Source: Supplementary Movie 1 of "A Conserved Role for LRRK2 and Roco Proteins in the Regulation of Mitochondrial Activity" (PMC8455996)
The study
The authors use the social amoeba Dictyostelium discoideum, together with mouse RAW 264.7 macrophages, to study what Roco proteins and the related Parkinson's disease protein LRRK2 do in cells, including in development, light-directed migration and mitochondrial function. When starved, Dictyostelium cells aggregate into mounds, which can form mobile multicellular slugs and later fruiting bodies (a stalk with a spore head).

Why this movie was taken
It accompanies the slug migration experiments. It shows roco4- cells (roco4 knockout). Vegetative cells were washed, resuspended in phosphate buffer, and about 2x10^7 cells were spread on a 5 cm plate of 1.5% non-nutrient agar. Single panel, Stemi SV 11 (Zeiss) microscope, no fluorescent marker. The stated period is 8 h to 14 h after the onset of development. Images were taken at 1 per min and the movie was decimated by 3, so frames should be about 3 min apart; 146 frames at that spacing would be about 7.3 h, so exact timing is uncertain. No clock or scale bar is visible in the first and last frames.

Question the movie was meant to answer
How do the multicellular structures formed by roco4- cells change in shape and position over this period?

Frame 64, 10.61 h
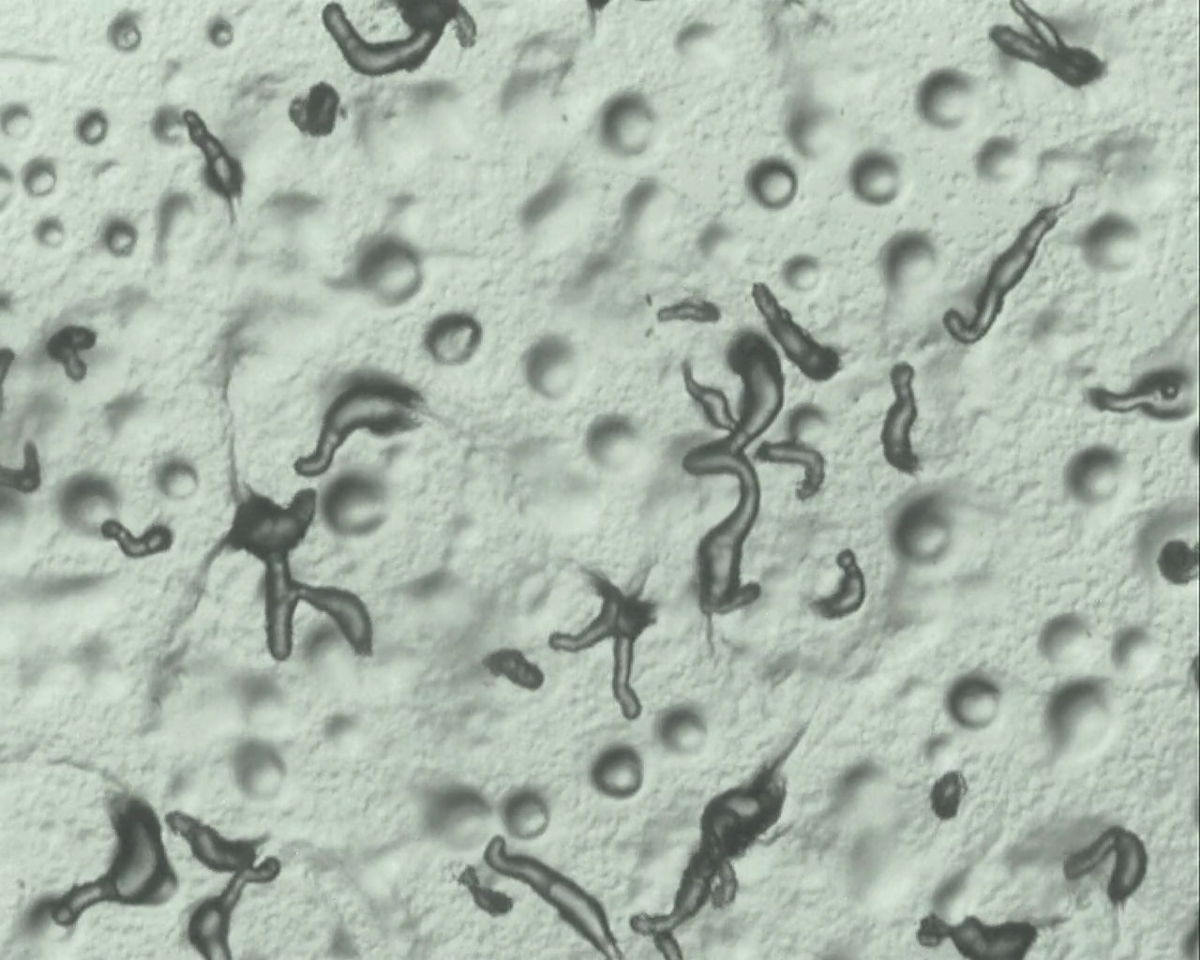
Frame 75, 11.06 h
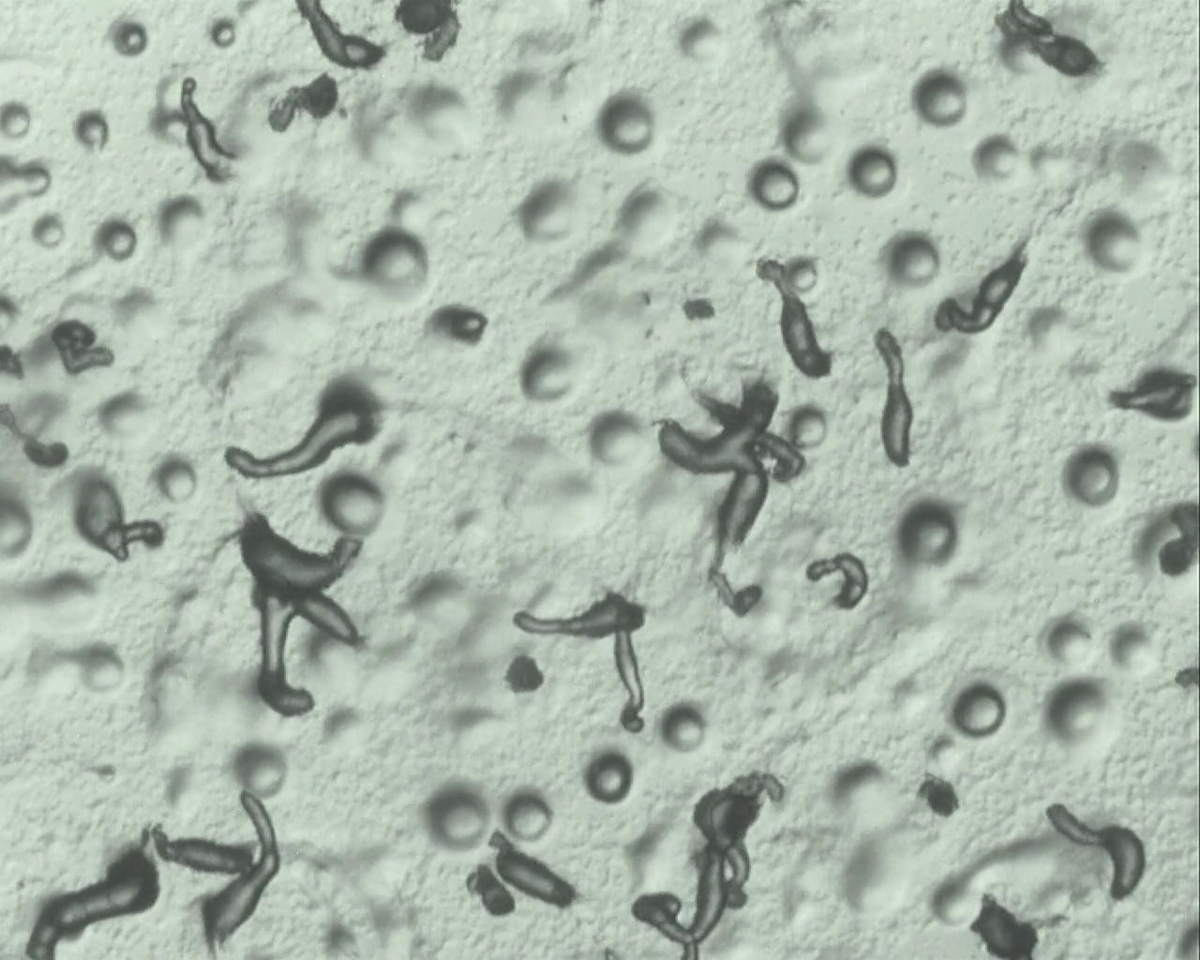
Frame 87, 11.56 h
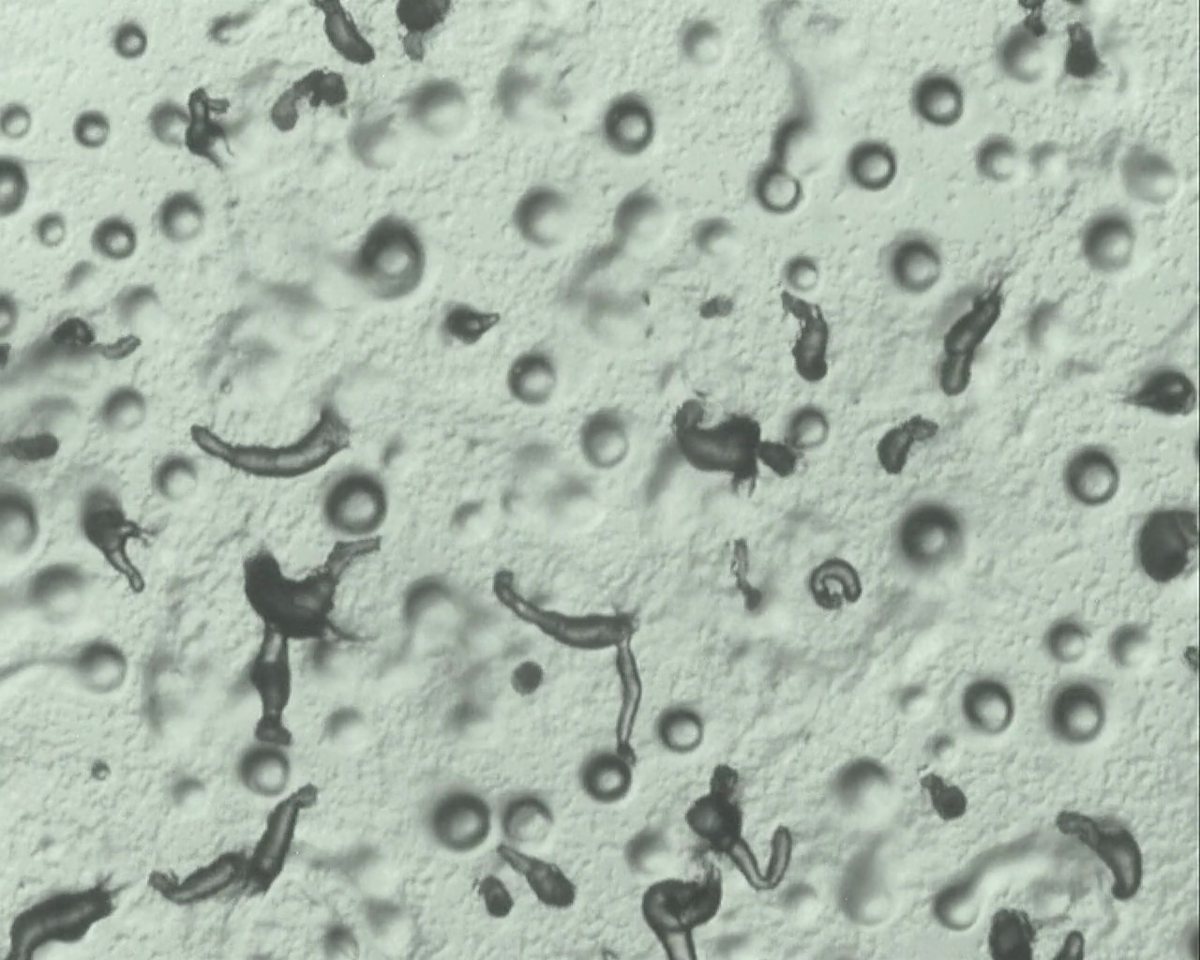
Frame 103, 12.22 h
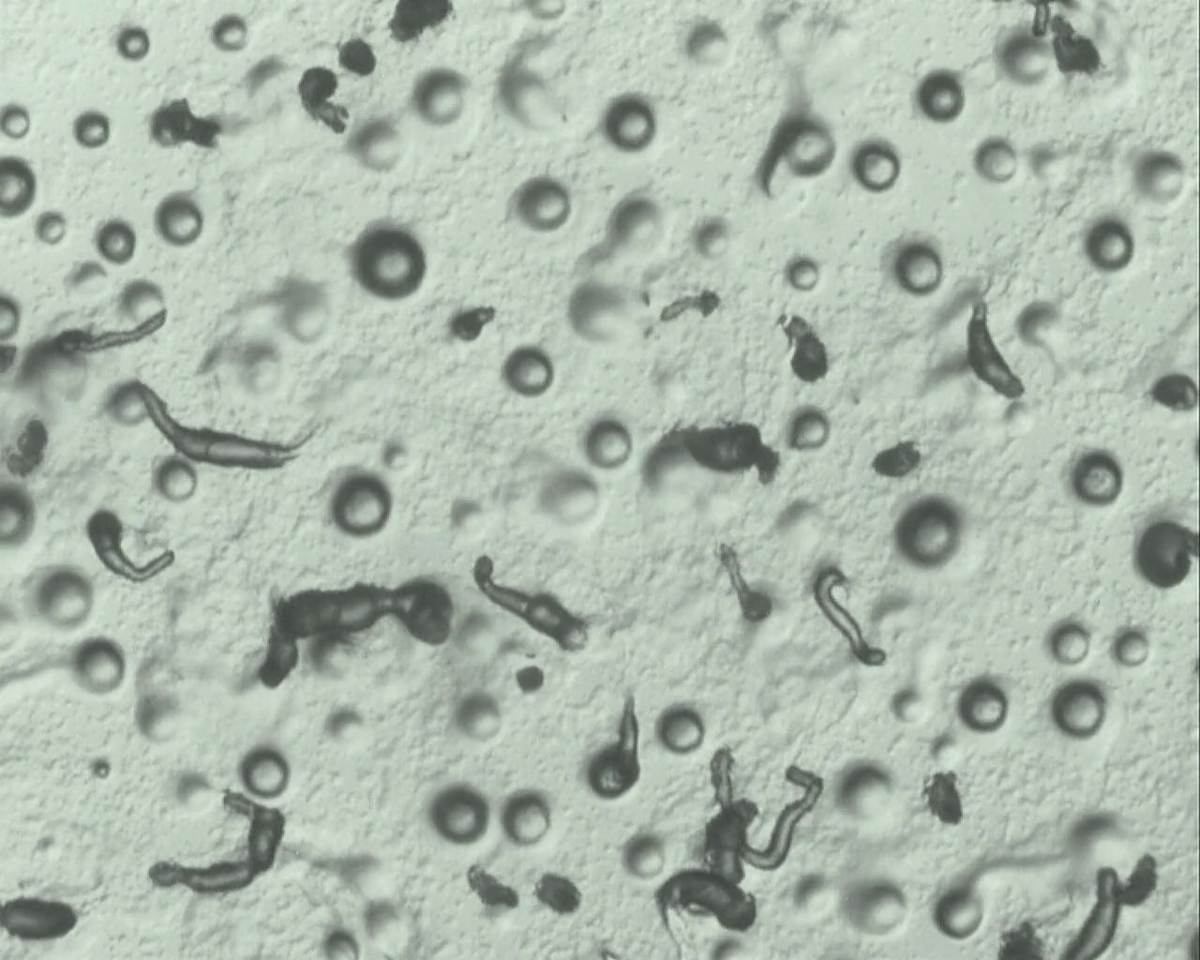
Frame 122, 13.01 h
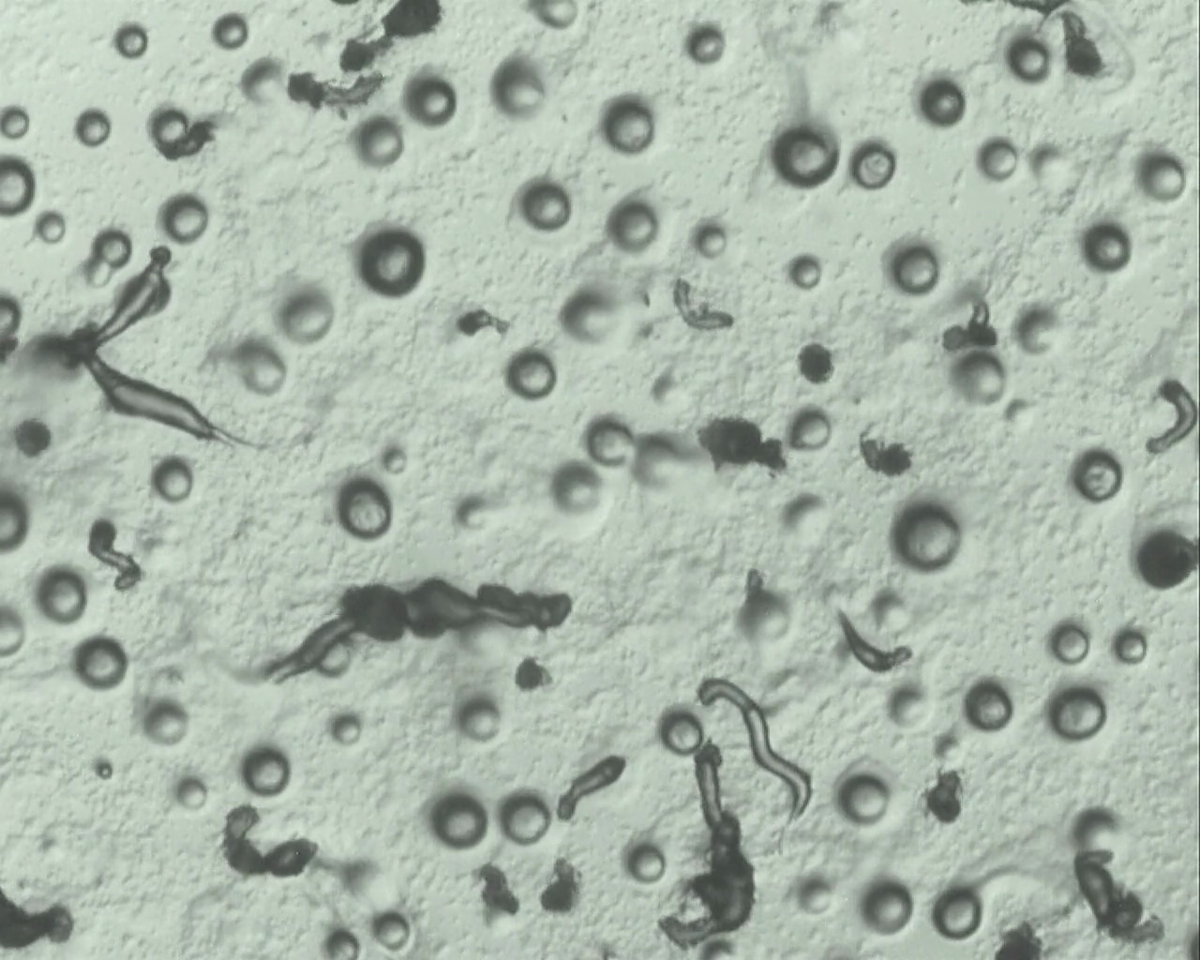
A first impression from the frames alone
Stationary, probably upright bodies return to flat crawling after a slug touches them. Seen: at the left, a small slug joins a blurred round body at about 10.6-10.9 h; the body draws in, darkens and puts out a front by about 11.0-11.4 h. Below centre, a disc that had stood still for over an hour is touched by a thin strand by about 11.5 h. It becomes pointed and dark by 12.2 h, and a flat slug crawls away from the spot by about 12.7 h and is still crawling at 14 h. Known: a standing finger can fall over and migrate as a slug. Inference: contact may deliver a tip or extra cells that switch a waiting body back to migration. Most untouched discs never do this, so the link with contact deserves a test.

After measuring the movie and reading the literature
Some slugs absorb young mounds they run into
In this slime-mould movie, slugs clearly absorbed 3 of the 10 young mounds that were seen to be clearly touched or crossed, while the other 7 stayed put, and the absorbed mounds had not been crawling slugs before.

What cannot be tested comes first: there are no cell labels, no side view and no wild-type movie. Whether mound cells join the slug, whose tip leads, and whether Roco4 matters all remain untested.

The first reader saw two stationary, perhaps upright, bodies become crawling slugs after a touch. The events are real, but both bodies are young mounds. Below centre, faint streaks at frames 15-36 gather into a round mound by frame 58. At the left, a smear condenses by frame 66. Nothing shows that either had been a slug or finger, so nothing 'returns' to crawling.

The contact is more than a touch. At the left, a slug's front enters the mound at about frame 65, a front leaves the far side at frame 75, and the mound is drawn into one longer slug. Below centre, the 'thin strand' is a whole slug that drains into the mound over frames 90-108; one new front appears at frame 110 and no ring remains. In a third case a thin slug covers or enters a mound at frame 104, fattens and leaves bare agar. Two more are probable; one of them may simply have been hidden.

Contact is not enough. Of 10 clearly scored contacts, 3 ended in absorption and 7 did not, including a mound crossed by the newly made slug itself. The left-hand mound had also lain against an earlier slug without converting. Mounds that were crossed dim and recover.

Among 73 automatic tracks, 7 were lost: 2 to slugs, 3 to neighbouring mounds, 1 re-detected and 1 false. None was an untouched mound becoming a slug. This is weak support: the 50 untouched persisting tracks were selected for persisting, and the detector missed two of the three clear absorptions. Outline volumes rise at the left but hardly at first below centre, so full pooling of cells is not shown.

The best account for these three events is coalescence of a slug with a late mound. That the slug's own tip then leads is inferred; below centre a new tip is possible. Tip dominance and fusing centres are known (abstract; passages), and classic grafts, recalled but not checked, point the same way. The source paper's passages, Figure 1 and supplement do not score these encounters.

What remains is a modest question: why some mounds are absorbed and most are not. Mound maturity does not sort the cases. Differentially labelled slugs and mounds, with a wild-type control, would answer it.

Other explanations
1. Standing finger falls back to migration. Against: formation from streaks or a smear with no earlier slug at either spot; no side view, so height is unknown. About 5%.
2. The slug passes over and hides the disc. True for several other discs, which reappear. Against at site 2: the later slug is narrower than the disc and no ring shows; at x144,y312 bare agar remains. It may hold for x129,y402. About 7% for the 3 clear events.
3. The mound was about to make a slug anyway. First-wave mounds at 8 h do so unaided (a check and the movie sheets). Against: none of the 7 lost tracks was an untouched conversion, though detector sensitivity was low. About 10%.
4. Discs are liquid drops. Against: they gather from streaks and drain into neighbouring mounds. Under 3%.
5. Contact is a trigger without cell transfer. Against: 7 of 10 contacts did nothing, and the slug's body enters in each clear conversion. Labels would be needed to exclude it. About 5%.

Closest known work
Nearest opened: PMC6478855 (selected passages): cAMP waves start at the slug tip and run backward; in regenerating dissociated slugs competing centres form and then fuse. Same: competing centres end as one. Different: dispersed slug cells, no slug entering a mound. What is left as new: only the description of 3 unstaged slug-mound absorptions in roco4- cells, and that most contacts do nothing.
PMC12711200 (selected passages; abstract): the tip as organiser; adgf mutant mounds rescued by ammonia. Different: chemical rescue; my search for transplant, graft or fusion found no such experiment in its passages.
PMC3488011 (abstract only): one tip organises the slug; caffeine overrides dominance.
PMC4627915 (abstract only): migration and competition in mixed slugs; not mound capture.
PMC3783435 (abstract only): mobile mounds of a dhkD mutant; a different process.
Recalled, not checked: classic tip grafts (Raper 1940; Rubin and Robertson 1975), where grafted tips take over host cells.

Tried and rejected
The first contact score was contaminated by the discs' own dark rings; it was tightened in a check. On rechecking, the lost track (583,830) is a curled slug, not a mound, and I removed it from the fusions. The 50 untouched tracks were not each checked by eye and may include debris. Fisher test 5/13 against 0/50, P=0.0002, is withdrawn: the 13 was a rough count, the 50 were selected as persisting, events are not independent, and absorption requires contact. Some area segmentations failed (site 1 f62 cut; x144,y312 slug merged with neighbours) and are not used. The disc at (380,989) emerges where a dark body withdraws; ambiguous, not counted. The maturity rule failed. Seven searches found no direct report of slugs absorbing mounds; the older literature is outside the open library.

